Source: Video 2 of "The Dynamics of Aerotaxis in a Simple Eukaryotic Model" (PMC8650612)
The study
The authors ask whether cells of the social amoeba Dictyostelium discoideum respond to differences in oxygen level, by confining a spot of cells under glass and measuring cell arrangement and movement.

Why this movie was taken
It is a higher-resolution view of the basic assay with growing cells (the parental strain AX2 in the paper's assay). A 10 µl drop of 50,000 cells was left to attach in a culture well, covered with nutrient (axenic) medium, then confined under two 14 mm glass coverslips to generate an oxygen gradient, with oxygen lowest at the cluster centre. Single panel, transmitted light, no fluorescent marker; the blue-grey tint is not a reporter. Only part of the roughly circular cluster is in view: the denser cells are at the left at the start, and the sparse surroundings at the right. The printed clock runs from 0:00 to 5:00 (hours:minutes); 301 frames, so about 1 min apart. No scale bar is visible in the frames supplied.

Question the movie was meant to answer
How, if at all, do the distribution, shape and movement of the cells change over time under confinement?

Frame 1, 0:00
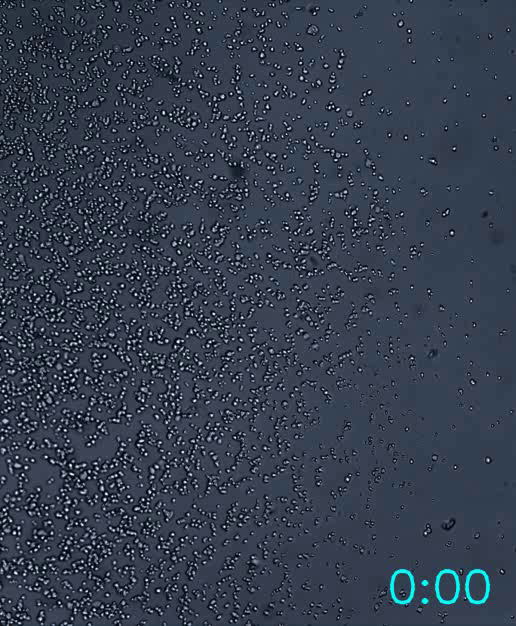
The Dictyostelium amoebae are just starting their confinement, still spread as the drop left them: crowded toward the cluster interior, thinning gradually into isolated cells outside, with no sharp front or ring. Each is a single cell that crawls by pushing out actin-driven pseudopods at its front while myosin II contracts its rear, and in nutrient medium it feeds by macropinocytosis and divides. These cells are growing rather than starving, so they should not be relaying the cAMP pulses that drive developmental aggregation, and none are arranged in streams.

Amoebae respire aerobically. Under glass, oxygen can resupply them only by diffusing in from the coverslip edge, so the crowded interior should consume it faster than it arrives, leaving the centre poorest. The experiment asks whether cells read that difference, by direction, speed or both. Secreted signals or nutrient depletion could build similar gradients, and this movie alone cannot separate them.

At present most cells look compact, rounded and refractile, singly or in small touching groups, with few obvious elongated cells. That suggests they are weakly polarised, perhaps recently flattened or disturbed by the coverslips. Oxygen is not visible here, and a single frame cannot show movement, so this is the baseline.

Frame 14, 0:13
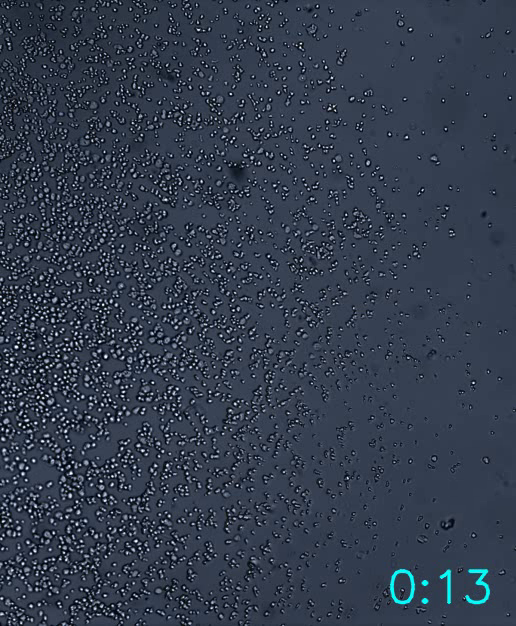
The amoebae are crawling individually, but the population has not yet reorganised. Over 13 minutes neighbours shift by roughly a cell length or a few, in no common direction, and the density still falls off gradually toward the outside with no front or ring. Some touching groups loosen, so interior cells look somewhat more separate and evenly spaced. Outside, the little group beside the dark debris breaks up, and a broader, flatter, low-contrast cell lies near it, while many others stay compact.

This fits cells re-adhering and restarting pseudopod extension after being covered, each changing direction at random. In growing Dictyostelium, such wandering alone tends to disperse clumps. Contact repulsion or a secreted repellent could also help, but these frames cannot tell them apart.

The cells are probably already drawing down oxygen under the glass, yet any gradient is either still too shallow or too recent to bias enough steps outward to show as a collective response.

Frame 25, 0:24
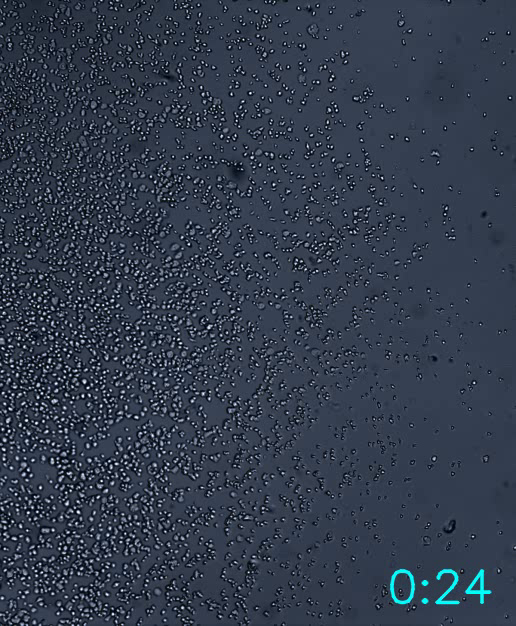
The amoebae keep dispersing as individuals, most visibly inside the cluster, where touching groups open up, bare patches shrink and the cells become more evenly spaced. Outside, a small group separates into distinct cells, while nearby large, rounded cells barely move. Neighbours therefore differ in motility, and displacements still share no obvious direction.

Random pseudopod-driven crawling would produce this: cells in clumps have free space to enter, so local unevenness fades before the cluster as a whole has had time to spread. Cells turning away on contact would speed that smoothing. The broad cell beside the debris has become rounder and better outlined, so its flat shape was temporary, perhaps a change in adhesion or in how the glass compresses it.

The overall decline in density persists, without a clear ring or emptied centre. Local spacing is thus changing before any outward front is evident. Respiration may be steepening the oxygen gradient meanwhile, but even spacing alone does not show that cells sense it.

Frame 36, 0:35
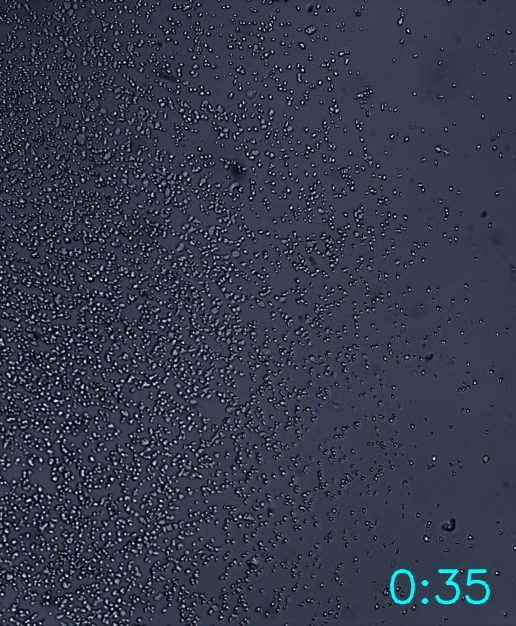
The amoebae now show the first trace of a shared outward bias, in a belt that lies inside the crowd and not at its outer edge. Traced from minute to minute, cells in this belt gain on average about a third of a cell diameter outward in 11 minutes, while those deeper inside and those outside show next to no net drift. The bias is small beside their random steps, so by eye the crowd still looks like individuals filling and opening gaps. A density difference alone would not give individual cells a mean heading. Probably respiration has by now made oxygen low and steep enough in this belt to guide pseudopods, though cells pushing off crowded neighbours, or a secreted repellent, could do the same.

Toward the outside, small groups change partners and cells shift by a few cell lengths at most in mixed directions.

The broad cell beside the debris contracts over several minutes into a small, bright, rounded cell. This strengthens the idea that its flat state was reversible, probably through cortical actomyosin tension and reduced adhesion. Growing Dictyostelium also round up for mitosis, but no cleavage is visible. The nearby bright, round cell stays almost in place, so motility remains uneven.

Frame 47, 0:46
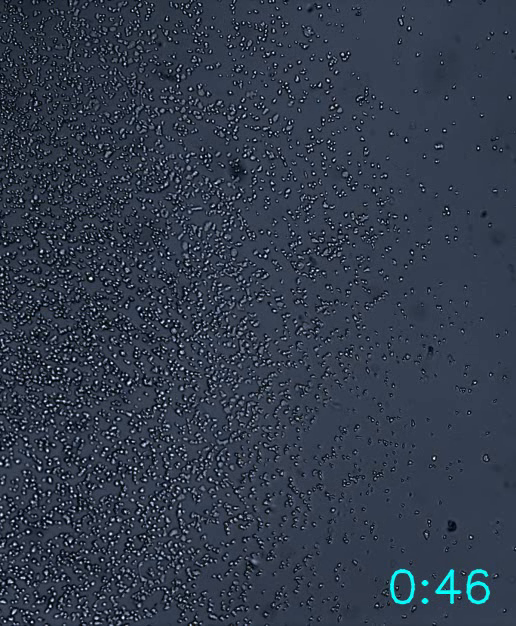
The amoebae in the belt inside the crowd now drift outward together, more strongly than before: on average about half a cell diameter in 11 minutes, while the deep interior and the cells outside stay without a shared heading. Here the cells look broader, paler and more often elongated than the compact, dark-edged cells behind them, as expected of cells that have spread and polarised to crawl. Their random movement is also greater than at the start, and other work finds that low oxygen raises Dictyostelium motility as well as guiding it (PMC8378850). The conspicuous bare patch next to this belt is partly filled. Random crawling would fill a gap too, but it would not give the cells a mean outward step, so a local bias is probable, toward oxygen or away from a secreted factor.

Farther out, pairs and small groups form and part again over a few cell lengths.

The cell beside the debris respreads from its bright, rounded state into a larger teardrop without dividing. This weakens the mitosis explanation and favours a reversible change in cortical tension or adhesion. Nearby, the large round cell becomes less regular in outline but hardly moves.

No ring has yet separated from the interior.

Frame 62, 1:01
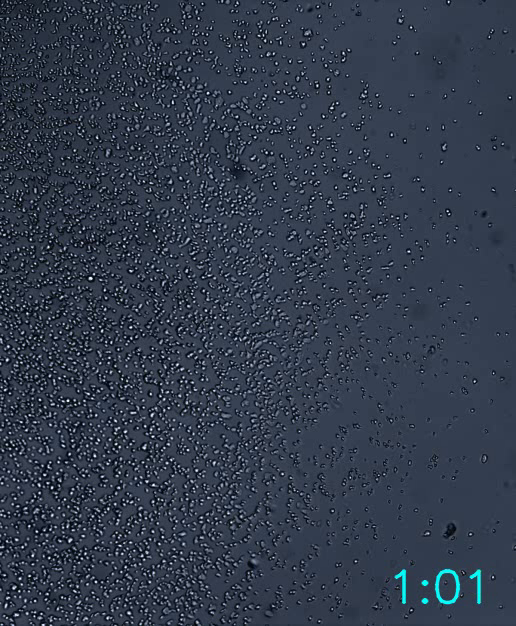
The amoebae now form a faint curved band that has begun to travel. Over 15 minutes its crest moves outward by about four cell diameters through the outer part of the crowd, and tracked cells in it share an outward drift that neither the deep interior nor the cells outside show. Cells join from the crowd behind, which thins only slightly, so the band is still low in contrast and patchy. It arises within the cluster, where oxygen should fall steeply, and not at the cluster edge, where crowding pressure would act most easily.

Outside the cluster, the bright, rounded cell that had barely moved divides into several. Within about five minutes its body becomes three-lobed and then a tight group of four or more small bodies, while the two small cells that lay beside it remain separately visible. A split into more than two suggests a multinucleate parent. Multinucleate Dictyostelium can cleave by several furrows at once (PMC7349700), although nuclei are not visible here.

The cell beside the debris changes from a teardrop to a form elongated along a different axis, with little displacement, so it is remodelling its cortex without sustained polarity. The large oval cell stays nearly in place.

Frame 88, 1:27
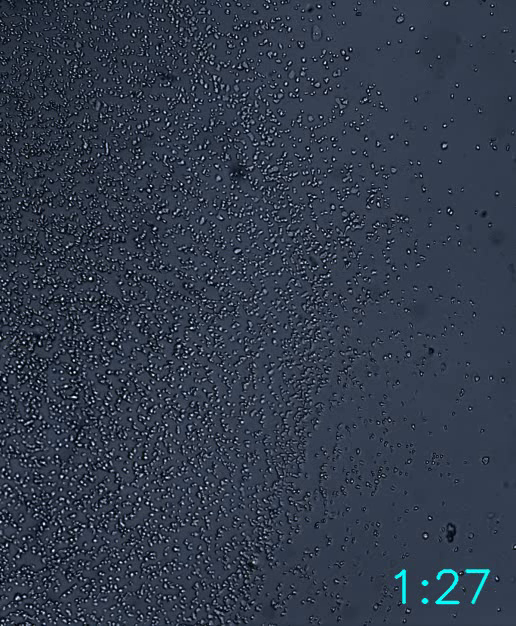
The amoebae in the band move outward faster and pack into a clearer front. Over 26 minutes the crest advances by about eight cell diameters into the formerly bare strip, and its cells form a curved band that ends more abruptly outside, while scattered cells beyond it show no matching drift. Tracked cells drift outward most strongly in and just behind the crest, and less with distance behind it. Random crawling should flatten a density profile, so a band that tightens as it advances, with its rear cells the most biased, suggests that those behind catch up. Probably the crowd's respiration makes oxygen lowest and steepest for them. A secreted repellent or depleted nutrient could act similarly. The centre is not visibly emptied.

Outside, the group left by the divided cell opens into several separate small cells that crawl apart, as daughters should. The cell beside the debris rounds up again, undivided.

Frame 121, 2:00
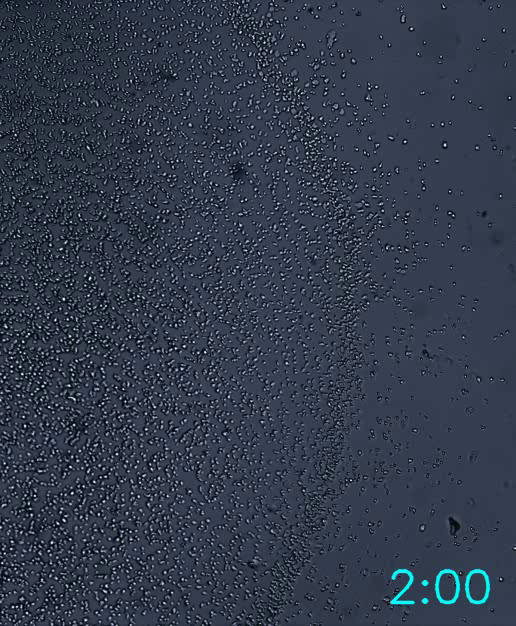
The amoebae have now consolidated into a travelling front. Over 33 minutes the band advances outward by roughly seven to nine cell diameters, somewhat slower than in the previous interval, while becoming narrower, denser and more continuous along its arc. Just behind it cells are left sparser and more evenly spaced, yet the deeper interior stays crowded, so only part of the population is carried along. Scattered cells outside show no matching outward drift, so the band closes on them and probably takes some in.

This supports a gradient the crowd makes for itself: respiration in and behind the band would lower oxygen, keeping it higher ahead and moving the steep zone outward with the cells. The strongest outward drift is again in and just behind the crest. That fits laggards in poorer oxygen being biased forward, while leaders reaching richer oxygen lose their bias, which would keep the band compact. Confined Dictyostelium form such oxygen-driven rings in other work, where the bias fades above about 2% oxygen (PMC8378850). Simple crowding pressure is less likely, because density dips behind the band, but a self-generated gradient of another factor remains possible.

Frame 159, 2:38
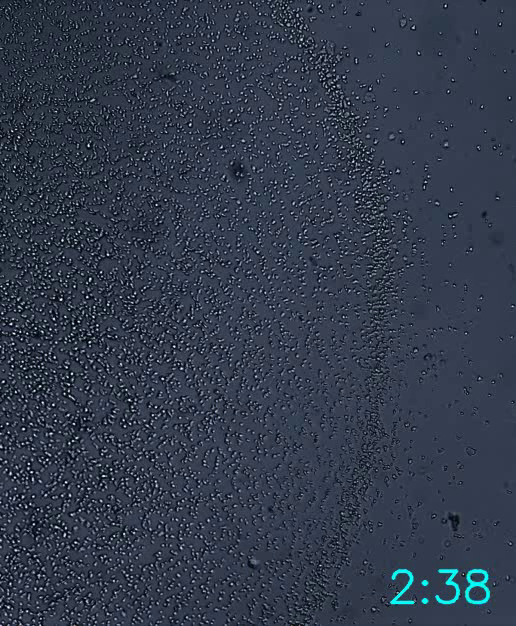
The amoebae are sustaining the front as a travelling band, but it is slowing. Over 38 minutes it moves outward by another five to seven cell diameters, about two-thirds of its previous pace, and stays about four cells wide and dense along its arc. Undirected crawling would broaden it by now, so its cells must keep correcting their positions, which supports the idea that respiration renews the oxygen gradient as they advance.

Tracked cells in the crest drift outward at only about two-thirds of the band's speed, and those farther back more slowly still, so the band leaves cells behind. It also overtakes scattered cells ahead, which drift nowhere, and taking these in would help replace the losses. Cells behind the band wander more than twice as far as those in the deep interior, which stays crowded; interior cells may sit where oxygen is uniformly low, with little slope to follow.

The bright, rounded cell beside the debris flattens abruptly into a large, low-contrast sheet, creeps toward the cluster and puts out several thin arms. It ends among small bodies, but neighbours overlap it, so division and simple contact cannot be separated.

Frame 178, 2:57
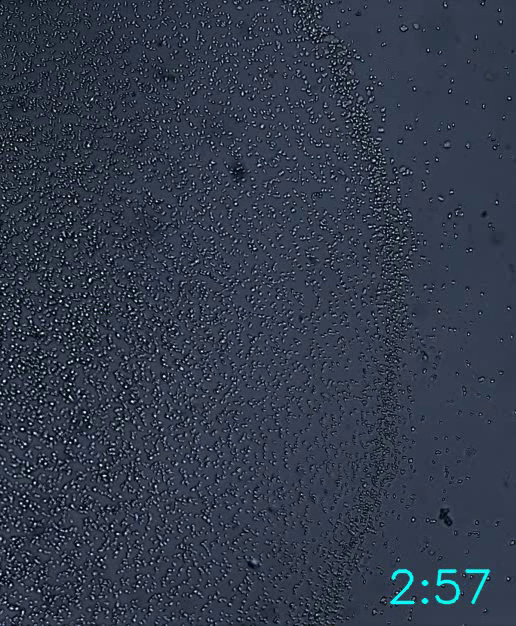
The amoebae keep the travelling band going with little change in form, but it slows further. In 19 minutes it advances by about two to two and a half cell diameters, roughly three-quarters of its pace in the previous interval. Its outer edge closes on more nearby scattered cells, while cells farther ahead still wander without a shared heading. Spaced cells continue to occupy the ground behind it; they too drift outward, but more slowly than the band, and so fall behind. The outward drift of cells in the crest has weakened along with the front, so the slowing reflects a weaker bias of its members and not only a change in recruitment. A shallower oxygen slope, as the band nears the supply at the coverslip edge, could do this, but oxygen is not measured.

Outside, the debris turns and shifts inward by a cell diameter or two while debris inside the cluster stays put, so crawling cells touching it may be tugging it. The large oval cell loses its clear outline without travelling, probably by flattening. Paired profiles beside the debris could be late division or mere contact.

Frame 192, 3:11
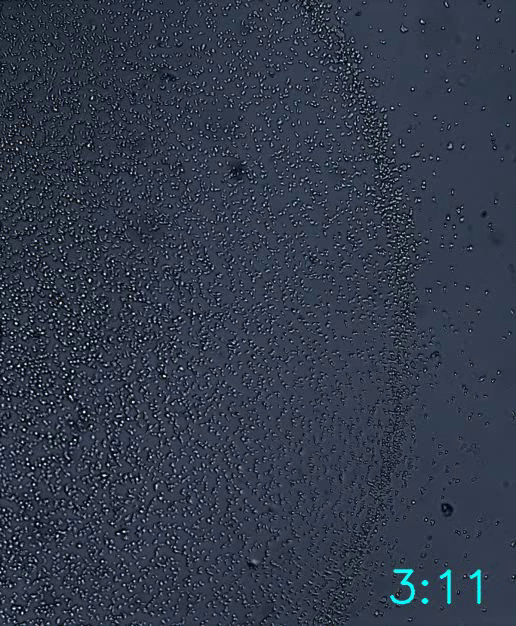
The amoebae keep the front moving and tighten one flank. In 14 minutes the band advances by about one and a half cell diameters, close to its earlier pace and nearly equal along the whole visible arc. In the lower flank, nearer the debris, the rear boundary gains about two diameters and the leading edge about one, so that stretch narrows, and the outer contour of the front becomes slightly smoother. A self-generated gradient could do this: oxygen diffusion blurs local irregularities, and cells falling behind would meet stronger depletion and a steeper slope, biasing them outward again. Random differences in speed should instead roughen the line.

Just behind this flank, some cells lie in loose files roughly parallel to the band. These are probably stragglers shed from it, not developmental streams, since they do not converge on any centre.

Ahead, cells still wander: a short chain beyond the debris separates into individuals. The paired profiles beside the debris are now two distinct bodies, which still does not settle division versus contact. The debris turns further and shifts along the front by a cell diameter or so, consistent with being tugged by cells.

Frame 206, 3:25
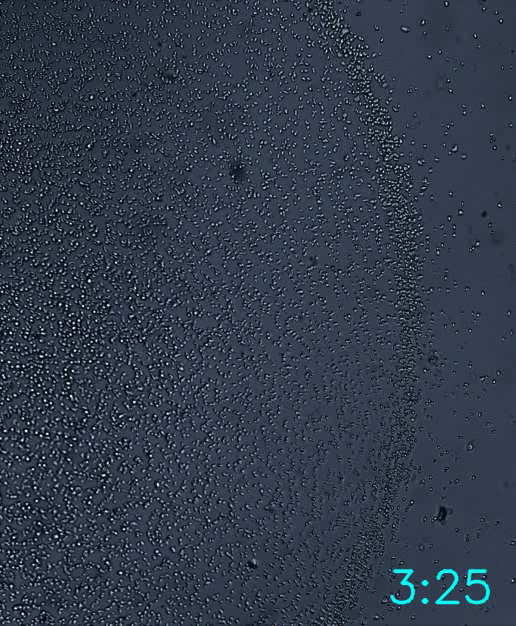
The amoebae keep the band travelling evenly along its arc. In 14 minutes both flanks and the middle advance by about one to one and a half cell diameters, so no part clearly outpaces the rest, as expected if the same feedback acts along the whole front. In the lower flank, nearest the debris, the rear boundary now moves less than the leading edge, so that stretch loosens again by about half a cell diameter. Loose files of cells persist behind it, consistent with continued shedding: cells just behind the band still drift outward, but more slowly than it moves. A few cells lie in a short line against its outer edge. They are probably newly met outsiders, since cells ahead show no outward drift, though leaders of the band are not excluded.

Farther out, cells regroup without a common heading. A broad, low-contrast cell regains a rounded, clear outline in place, so flattening there too is reversible. The debris turns and shifts by about a cell diameter, partly inward, with a cell now against its inner side. This supports tugging by adhering cells, although contact alone does not prove it.

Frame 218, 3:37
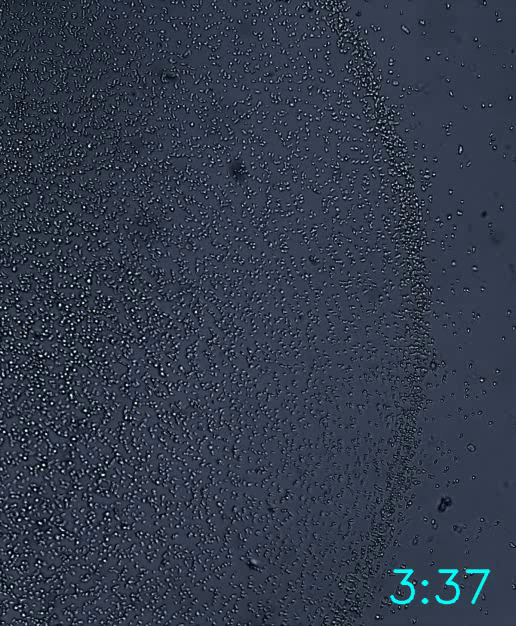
The amoebae keep the front travelling as a compact band. In 12 minutes the whole visible arc advances by a little over one cell diameter, flanks and middle alike. In the middle, the leading edge and rear boundary move outward together, so the band keeps its width of about four cells. In the lower flank, too, the width hardly changes. Holding a constant width while random turning goes on requires that cells at the back keep catching up or are left behind. Tracked cells show both: those in the crest drift outward most, while those behind it drift more slowly than the band and drop away. The proposed oxygen feedback would do this, with a stronger slope at the rear and less bias for leaders in richer oxygen. Cells behind the lower flank remain spaced out, with loose files less distinct, as if stragglers are dispersing.

Ahead, amoebae still regroup without a common heading. The debris turns and shifts one or two cell diameters, now mainly parallel to the front, leaving behind the cell that lay on its inner side. That cell was therefore probably not a lasting tether, although tugging by others remains possible.

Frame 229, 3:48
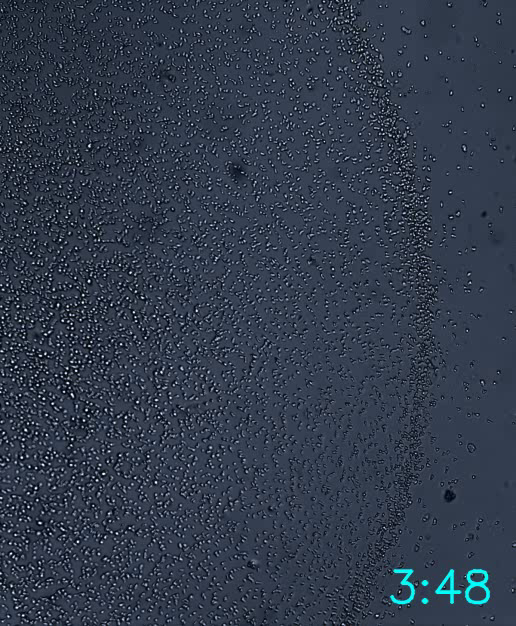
The amoebae keep the band moving outward at an even pace, by about one cell diameter in 11 minutes along the middle and both flanks. The ragged double line of cells in the lower flank draws together slightly, with a cleaner outer edge, as its rear boundary gains a little more than its front. Rear cells catching up under a steeper oxygen slope would do this, though shedding could also narrow it. Spaced cells still occupy the ground behind, so the band does not sweep it clean.

At mid-arc, a dark body just ahead stays put while the front closes around it, showing that the band advances relative to the substrate and does not push everything before it. Ahead, cells still regroup without a common heading, and the large oval cell barely travels. The bigger debris turns and shifts along the front and slightly outward, reversing its inward drift, as irregular tugging or bumping by cells might produce.

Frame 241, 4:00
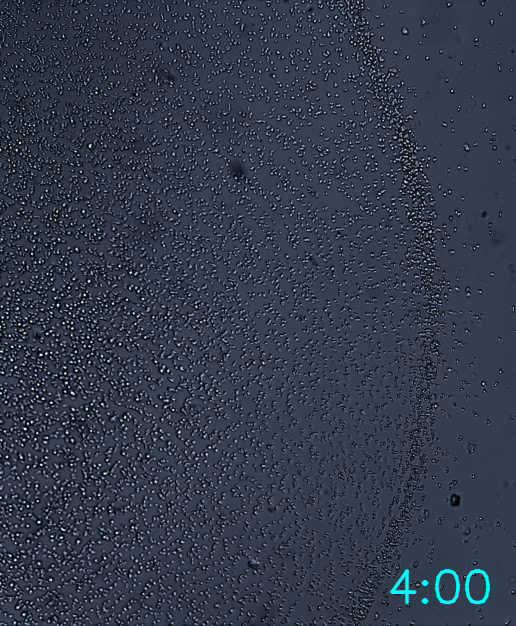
The amoebae keep the band advancing by about one cell diameter in 12 minutes, equally at mid-arc and in both flanks when measured outward from the cluster. The front looks flatter than it did, but mostly because an expanding arc loses curvature as its radius grows; no separate straightening is needed. Its outer contour stays smooth, which random differences in speed along the line would not maintain, so local feedback from depleted oxygen remains a good explanation.

The lower flank narrows a little further. Behind it, a thin file of cells runs parallel to the band across a narrow gap, probably rear cells falling behind. Cells at this distance still drift outward, but at about half the pace of the front or less, so few should rejoin unless the band slows.

Ahead, scattered cells still share no heading. The dark body at mid-arc is now within the band, which flows around it. The large oval cell takes on an angular outline without travelling, as local protrusion or uneven adhesion might produce. The debris turns and drifts outward by about a cell diameter, staying ahead of the band.

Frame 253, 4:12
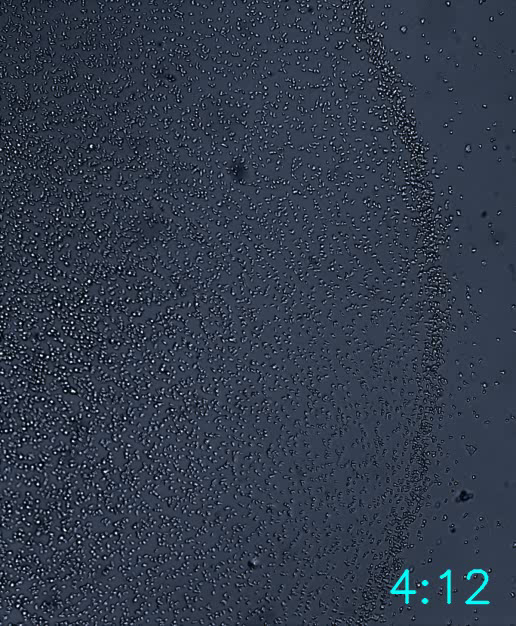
The amoebae keep the band advancing, by about one cell diameter in 12 minutes with no consistent lead for flanks or middle. In the lower flank the outer edge gains about a cell diameter and the rear somewhat less, so the strip widens by only a fraction of a cell. Small gaps open within it, which random turning alone would produce. Tracked cells in the crest still drift outward and those ahead still do not, so the bias persists although both it and the front are much weaker than two hours ago. Loose files still lie behind this flank; cells there drift outward more slowly than the band, with no clear sign that they rejoin.

Ahead, scattered amoebae regroup without a shared heading. The large cell sharpens into a triangular outline in place, protruding or anchored at its corners without polarising into travel. The debris moves outward by one or two cell diameters and gains a lobed profile, either through turning or because cells adhere to it.

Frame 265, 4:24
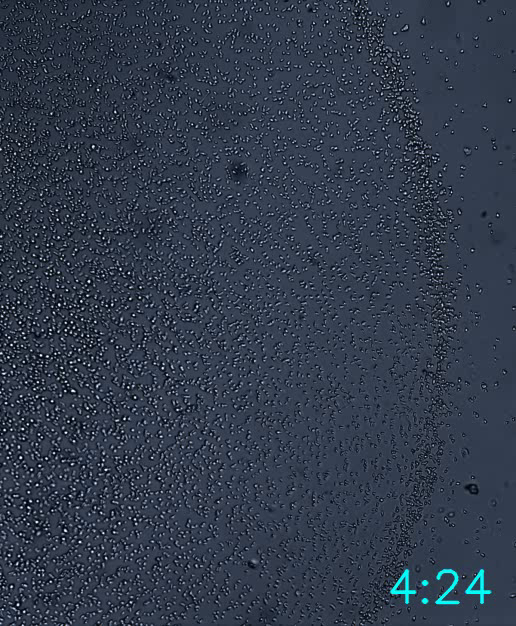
The amoebae keep the band moving outward, by slightly less than one cell diameter in 12 minutes along the whole visible arc. The lower flank does not tighten: its leading edge gains a little more than its rear, so it ends slightly broader and still has gaps, though cells have changed places within it. The upper flank keeps its width, and the outer contour is a little less smooth. Such small, unsynchronised changes, under half a cell diameter, are what random turning produces in a strip whose average width the outward bias maintains. Behind the lower flank, the short file of cells breaks into spaced individuals with no clear catch-up, supporting continued shedding.

Ahead, cells still regroup without a shared heading. The large triangular cell fades and then partly recovers a rounder outline almost in place, so its corners were transient, probably through changing adhesion or protrusion. The debris loses its lobed profile within minutes, then moves outward by a cell diameter or two, keeping ahead of the band.

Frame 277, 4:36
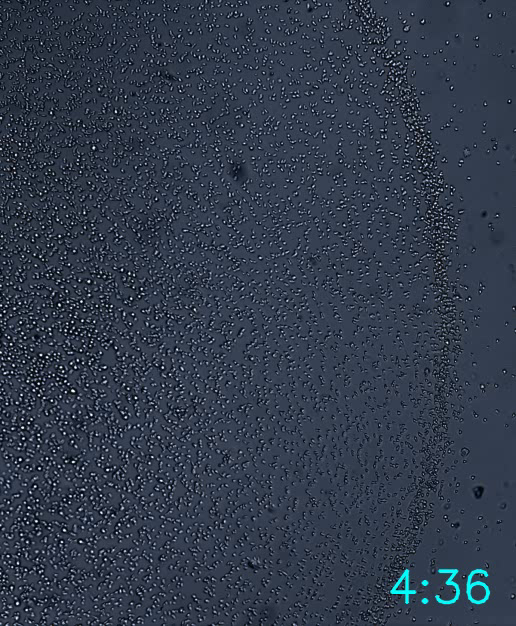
The amoebae keep the band travelling, and its upper flank draws into a slightly narrower strip. There the rear boundary moves outward by over one cell diameter and the leading edge by a little less, so the narrowing comes from behind, by about a third of a cell. The lower flank also narrows slightly, again from the rear. Rear cells responding to a steeper oxygen slope would do this, but shedding of stragglers could also thin the strip, and the change is small enough to be chance regrouping. Flanks and middle all advance by about one cell diameter in 12 minutes. Spaced cells still occupy the ground behind, and the dark body that the band enclosed at mid-arc now emerges on its inner side, so the cells have passed around a fixed obstacle.

Ahead, scattered amoebae change neighbours without a shared heading, so the outward bias still seems confined to the crowd. The large cell regains a sharp, rounded outline in place, again reshaping without polarising. The debris turns and moves outward by one or two cell diameters, still clear of the band, so contact with the front is not what moves it.

